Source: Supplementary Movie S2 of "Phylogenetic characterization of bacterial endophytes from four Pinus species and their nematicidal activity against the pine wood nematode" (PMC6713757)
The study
The authors isolate bacteria living inside needles, stems and roots of pine trees in Korea, prepare ethyl acetate crude extracts from their cultures, and test these in vitro on eggs, L3/L4 juveniles and adults of the pine wood nematode Bursaphelenchus xylophilus.

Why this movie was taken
It is the solvent control (control 2) of the egg test. Eggs were exposed to 3% DMSO in methanol, the liquid used to dissolve the extracts, with no extract. The other egg conditions are water, the nematicide abamectin and two bacterial extracts. About 100 eggs were used per test in 96-well plates, with readings at 24 h; the movement of the embryo was used to check egg quality. Single greyscale panel, transmitted-light view, no fluorescent marker. The printed clock runs from 00:00 s to 00:06 s, read here as 6 s over 7 frames, some of them repeats. The time since treatment is not printed. Scale bar 100 µm.

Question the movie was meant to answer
What is the state of eggs kept in solvent alone, and does anything in or around them move or change during the clip?

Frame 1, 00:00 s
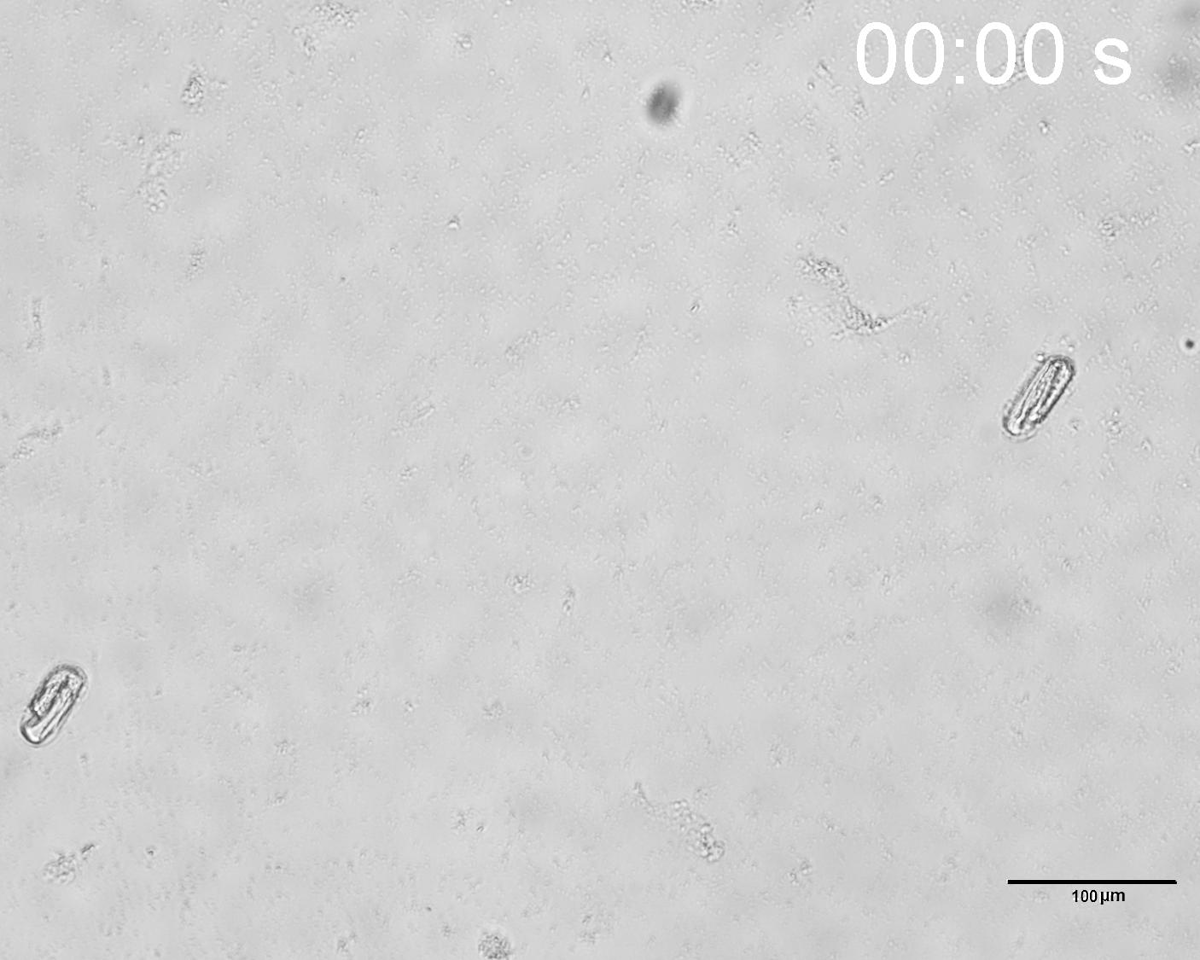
Each pine wood nematode egg encloses one embryo in a stiff, transparent shell. In nematodes generally, this shell combines a chitin-containing layer with an inner permeability barrier that slows the entry of solutes (PMC5603424, for C. elegans). The embryo builds a ball of cells, elongates into a worm and folds to fit. Once its body-wall muscles work, it twitches and turns inside the shell. In this species the first moult occurs in the egg, and a second-stage juvenile hatches. The solvent control asks whether DMSO and methanol alone harm the embryo or stop its movement, so that damage in the extract wells can be assigned to bacterial compounds.

Both eggs here are unhatched and appear late in development. Their shells, about 55–60 µm long, have smooth, unbroken outlines, and lengthwise lines inside suggest a worm-shaped body doubled back on itself. In the egg near the field's edge, one limb of the fold ends bluntly partway along the shell; in the other egg the lines run nearly parallel. The contents fill most of each shell, leaving a thin clear rim in places, with no obvious collapse or leakage. The surrounding granular clumps are unidentified, possibly culture residue or bacteria. Intact form does not prove viability; movement of the folded body would be the stronger evidence.

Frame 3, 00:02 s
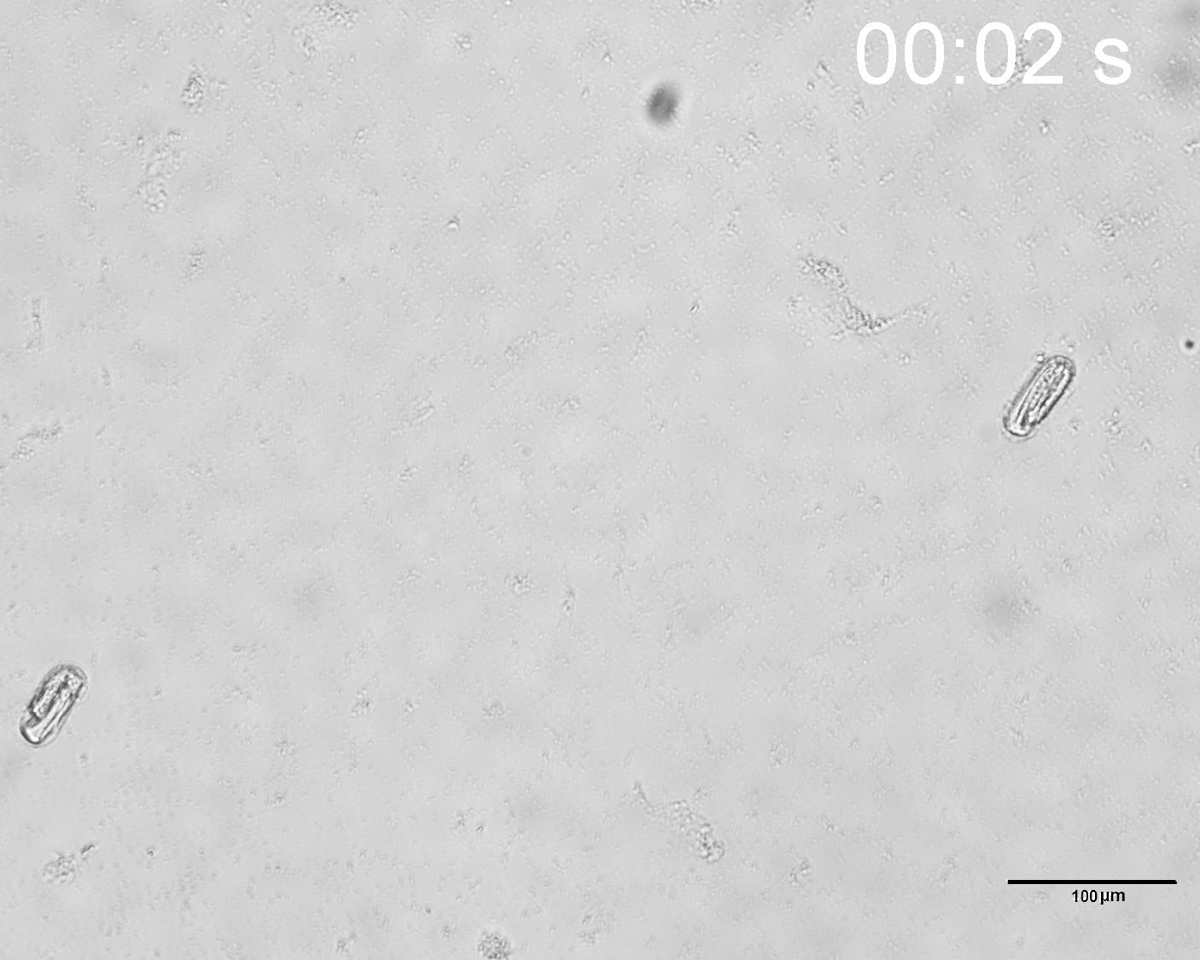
The embryo in the egg beside the large granular clump is moving inside its shell, which is direct evidence that it is alive in solvent alone. The lengthwise lines of its folded body are rearranged over 2 s, both along the middle and at the end carrying a small attached granule, where the body shifts against the shell. The shell keeps its position and outline, and the neighbouring clump stays in place, so drift or a focus change does not explain it.

Contraction of body-wall muscle is the likely cause, making the folded body slide or roll against a stiff shell that does not bend with it. Movement alone does not show whether nerves drive it: in C. elegans, early embryonic flipping is largely independent of synaptic transmission, while late-stage movement needs it (PMC9448323).

The embryo in the other egg moves far less. The blunt end of its shorter limb and a patch of the adjoining limb shift slightly, by about 1 µm or less, while its overall posture holds. Such small, local shifts suggest a living embryo in a quiet spell, since embryos can move intermittently. Neither egg hatches or leaks.

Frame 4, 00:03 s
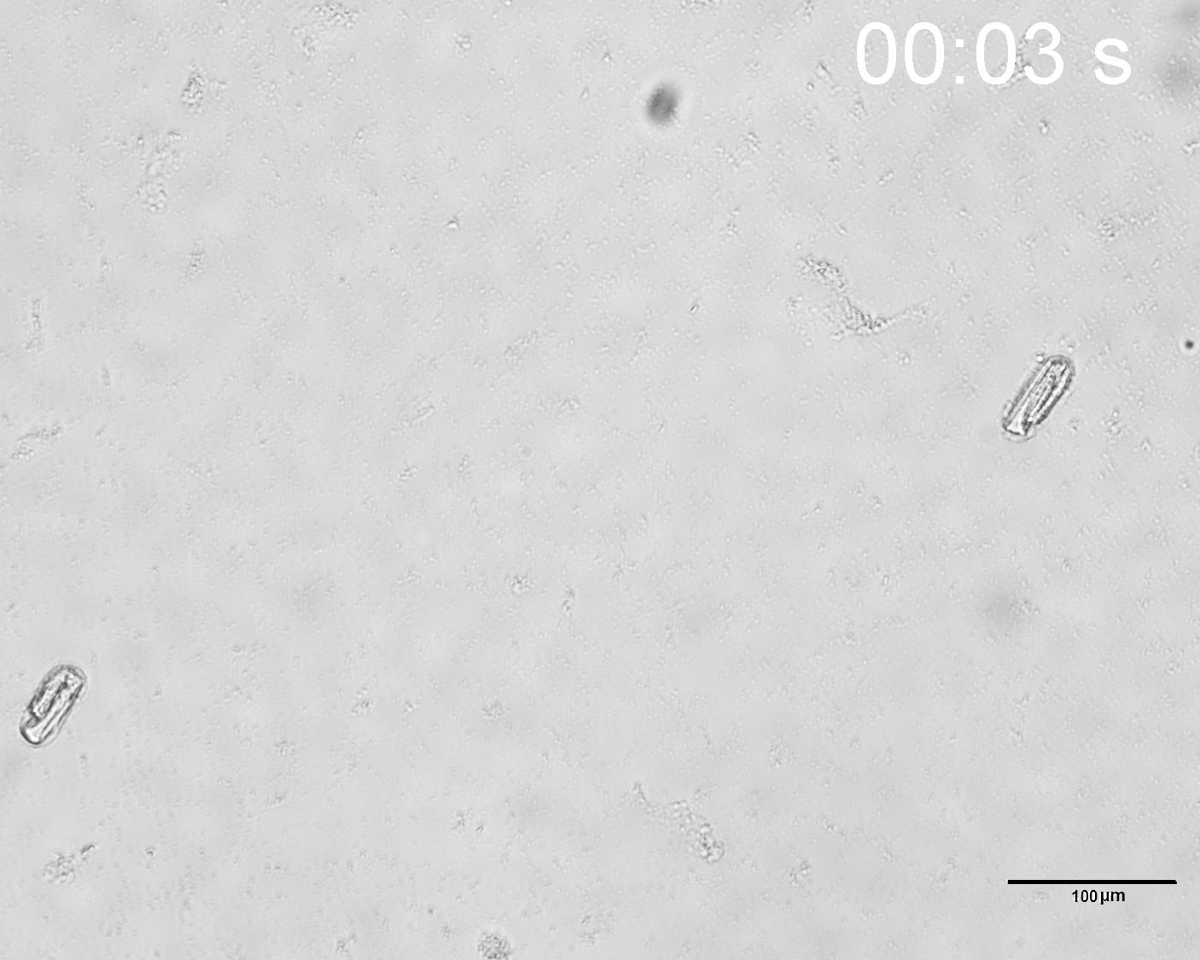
The embryo in the egg beside the large granular clump keeps moving within its shell, at about the same pace as before. In 1 s the lengthwise lines of its folded body have regrouped. They now diverge toward the end away from the small granule stuck to the shell, where a pale patch has broadened into a wedge between what are probably two limbs of the fold, or beside a tapering body end. The shell stays in place, as do the surrounding granules, so field drift or a focus change is a poor explanation.

Growth or solvent-driven shrinkage would hardly rearrange a body this fast. Brief body-wall muscle contraction is the likelier cause, sliding one limb of the body past another, and it implies working muscle in this embryo despite the solvent. The other embryo keeps its posture and shows only slight internal shifts, so it remains in its quiet spell. Both shells remain closed.

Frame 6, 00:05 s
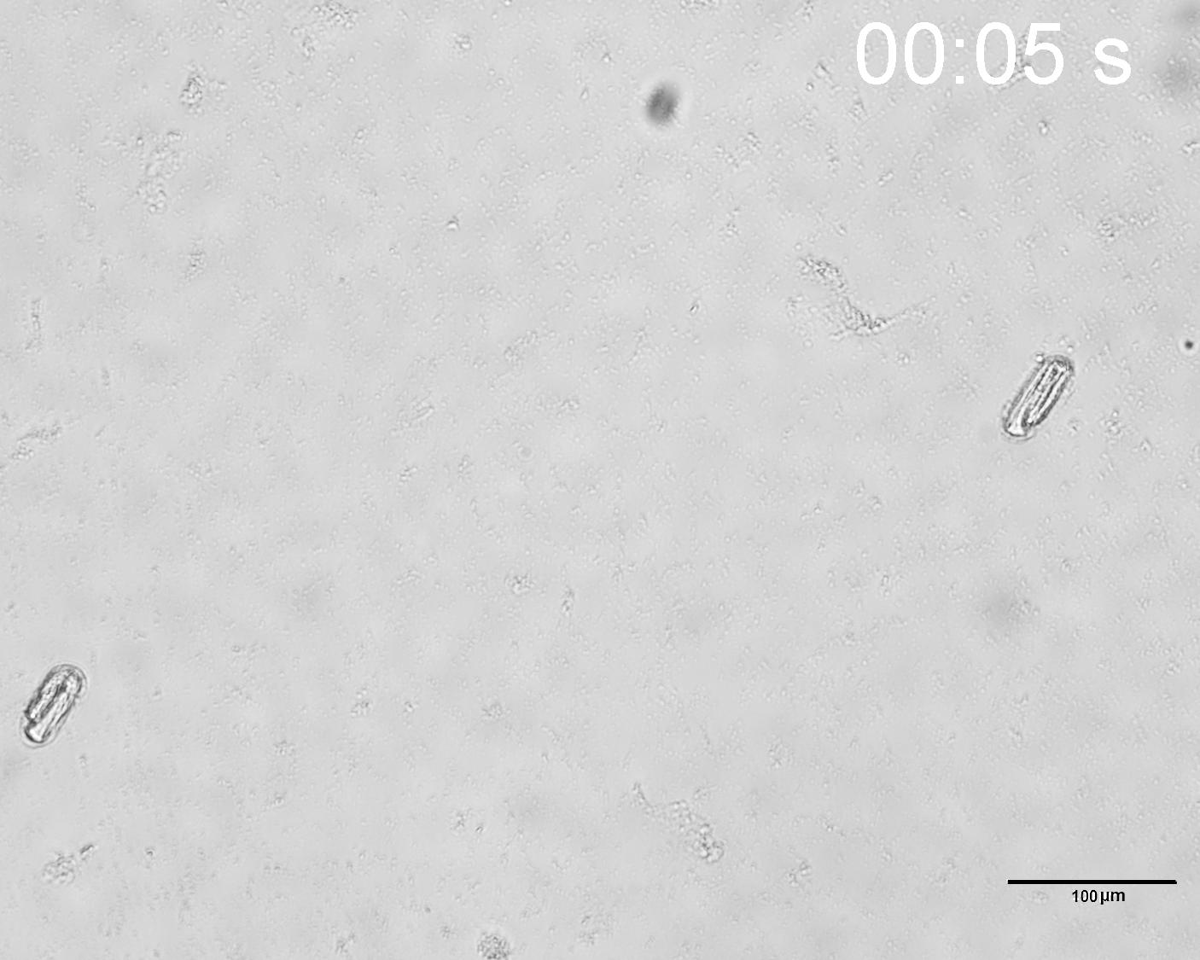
The embryo in the egg near the field's edge has passed from slight shifts to a clear change of posture, which leaves little doubt that it is alive. The movement starts by 00:04, when its body indents near the end farther from the blunt limb tip. By 00:05 that shorter limb has slid about 3 µm lengthwise along the egg. The bend of the body at the end it approaches has drawn back by about 1.5 µm, exposing a thin clear rim of fluid beneath the shell. The shell itself and the granules around it stay in place.

Body-wall muscle contraction, sliding one limb along the other, best explains so quick a change. Solvent-driven shrinkage would probably be slower and would not advance one limb while the adjoining bend withdraws.

The embryo beside the large granular clump continues to change posture, more subtly than in the previous second. Both embryos therefore appear motile in solvent alone, though two eggs cannot give a survival rate. Neither has hatched.

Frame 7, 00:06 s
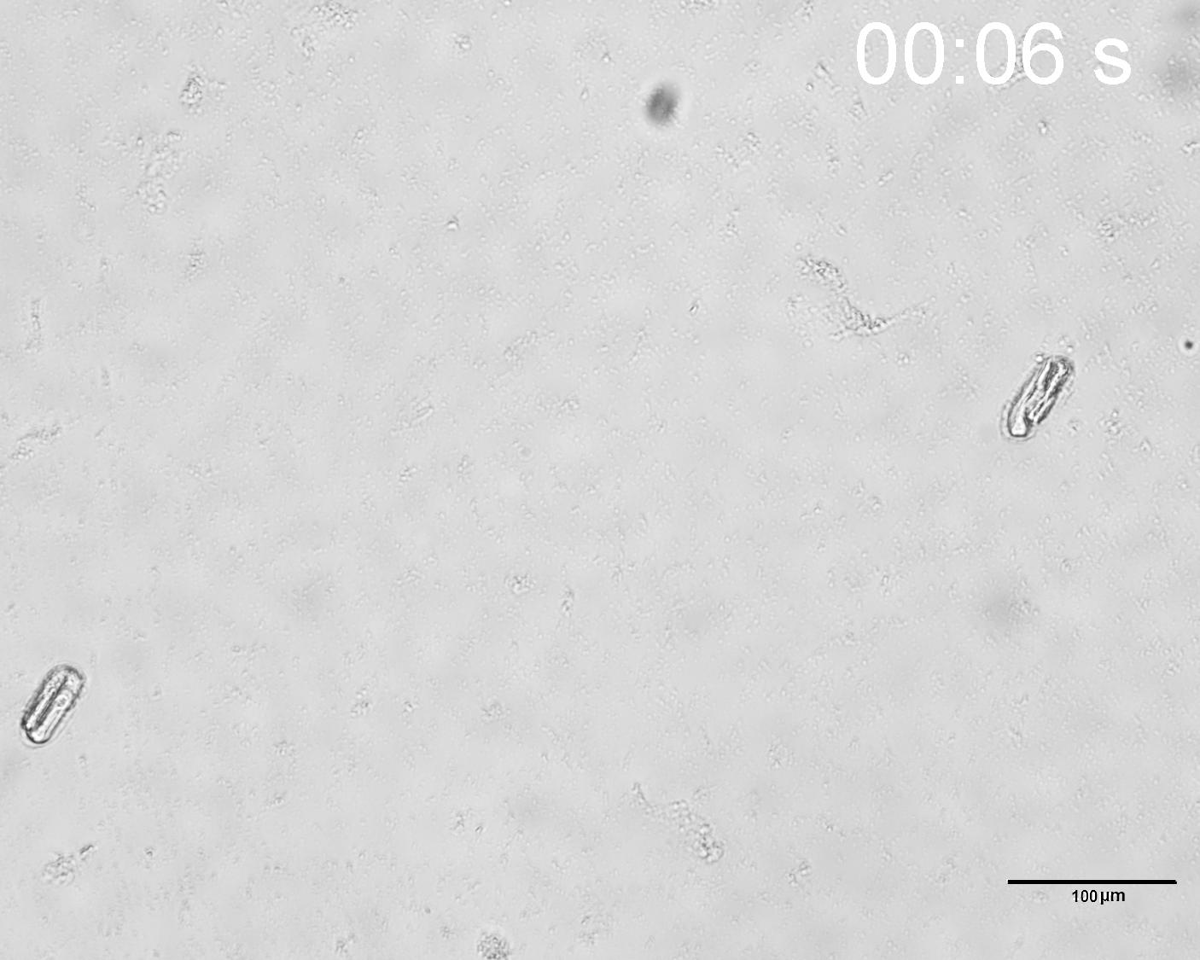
Both embryos are still moving inside closed shells at the last time point, so muscle activity persists in solvent alone. In the egg beside the large granular clump, the body has pulled away from the shell along one flank near the wedge end, widening the clear fluid space there, while the gap at the tip of that end is about the same. Its straight internal lines have become kinked, as if one limb of the fold were bending against the other. This is the largest change in this embryo so far.

In the egg near the field's edge, the shorter limb has slid about 6 µm farther along the shell in the same second, so that its blunt end now lies close to the end of the egg. The lines between the limbs run straighter, and a small round outline has appeared in the opposite limb, probably because the body slid or rolled; what it marks is unclear.

The shells and surrounding granules stay in place. Shrinkage in the solvent could also widen a fluid space, but would not readily explain the repeated rearrangements in both eggs. Neither egg hatches or visibly leaks, though six seconds at an unknown time after treatment cannot exclude slower harm.

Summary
Each pine wood nematode egg holds an embryo folded inside a stiff, closed shell. In nematodes generally, the shell and its inner permeability barrier slow solute entry, and body-wall muscle contractions slide the folded body against itself and the shell. Here two late-stage, unhatched embryos sit in DMSO and methanol without extract.

The embryo beside the large granular clump moves in every second of the clip. Its body lines rearrange by 00:02, a pale wedge broadens between them at 00:03, movement eases at 00:04–00:05, and at 00:06 the body is kinked and partly drawn away from one flank of its shell. The embryo near the field's edge makes only slight local shifts until 00:03. It then starts to move strongly at 00:04, and its shorter limb slides about 9 µm along the egg by 00:06. Muscle contraction best explains these repeated posture changes, although muscle itself is not resolved. The shells and nearby granules stay in place, and neither egg hatches or visibly leaks.

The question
Largely answered for these two eggs. Both are intact, unhatched and contain living, motile embryos in solvent alone. Around the eggs nothing clearly moves: granules and clumps hold position, so drift does not explain the changes inside the shells.

The study's other egg movies give a scale. In water (Movie S1) all four eggs in view move to a broadly similar extent. In the clip with abamectin (Movie S3) two of three eggs are motionless, and in the Stenotrophomonas extract (Movie S4) all three are. The third abamectin egg moves vigorously, however, so movement does not by itself rule out harm, and the still eggs have denser, granular contents that may reflect damage or an earlier stage.

The movie cannot show survival or hatching rates, later harm, or subtle slowing, and exposure time is unprinted. The authors' legend supplies the outcome: 95% of eggs hatched after 24 h in solvent, against 100% in water.

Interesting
1. The embryos move at different times: one is active throughout while the other is nearly quiet, then slides strongly. In C. elegans, late embryos alternate bouts of movement with pauses and show rhythmic quiescence with a period of 25–50 s about an hour before hatching (PMC9448323). These embryos may have a similar rhythm, or may differ in age. Confidence is high for the difference, low for a rhythm. Filming many staged eggs for several minutes, in water and solvent, would test this and show how long to watch before scoring an egg dead.

2. Clear fluid space widens along one flank of the embryo beside the clump at 00:06, while the gap at the adjacent tip does not. Bending that redistributes fluid fits this local change better than overall osmotic shrinkage, but slight shrinkage is possible. Confidence is moderate. Embryo volume could be measured by optical sectioning during solvent addition and washout.

3. Neither shell visibly bends as the embryo pushes, so the shell is probably still stiff. Whether hatching is near is unknown. In Pristionchus pacificus, which also moults inside the egg, active movement gives way to a quiet spell before hatching (PMC4177371), so a still egg could be moulting and not dead. Confidence is low for these eggs. Following similar eggs to hatching, while measuring movement, shell stiffness and dye entry, would show when the embryo falls quiet, when the shell softens, and when extracts could reach it.

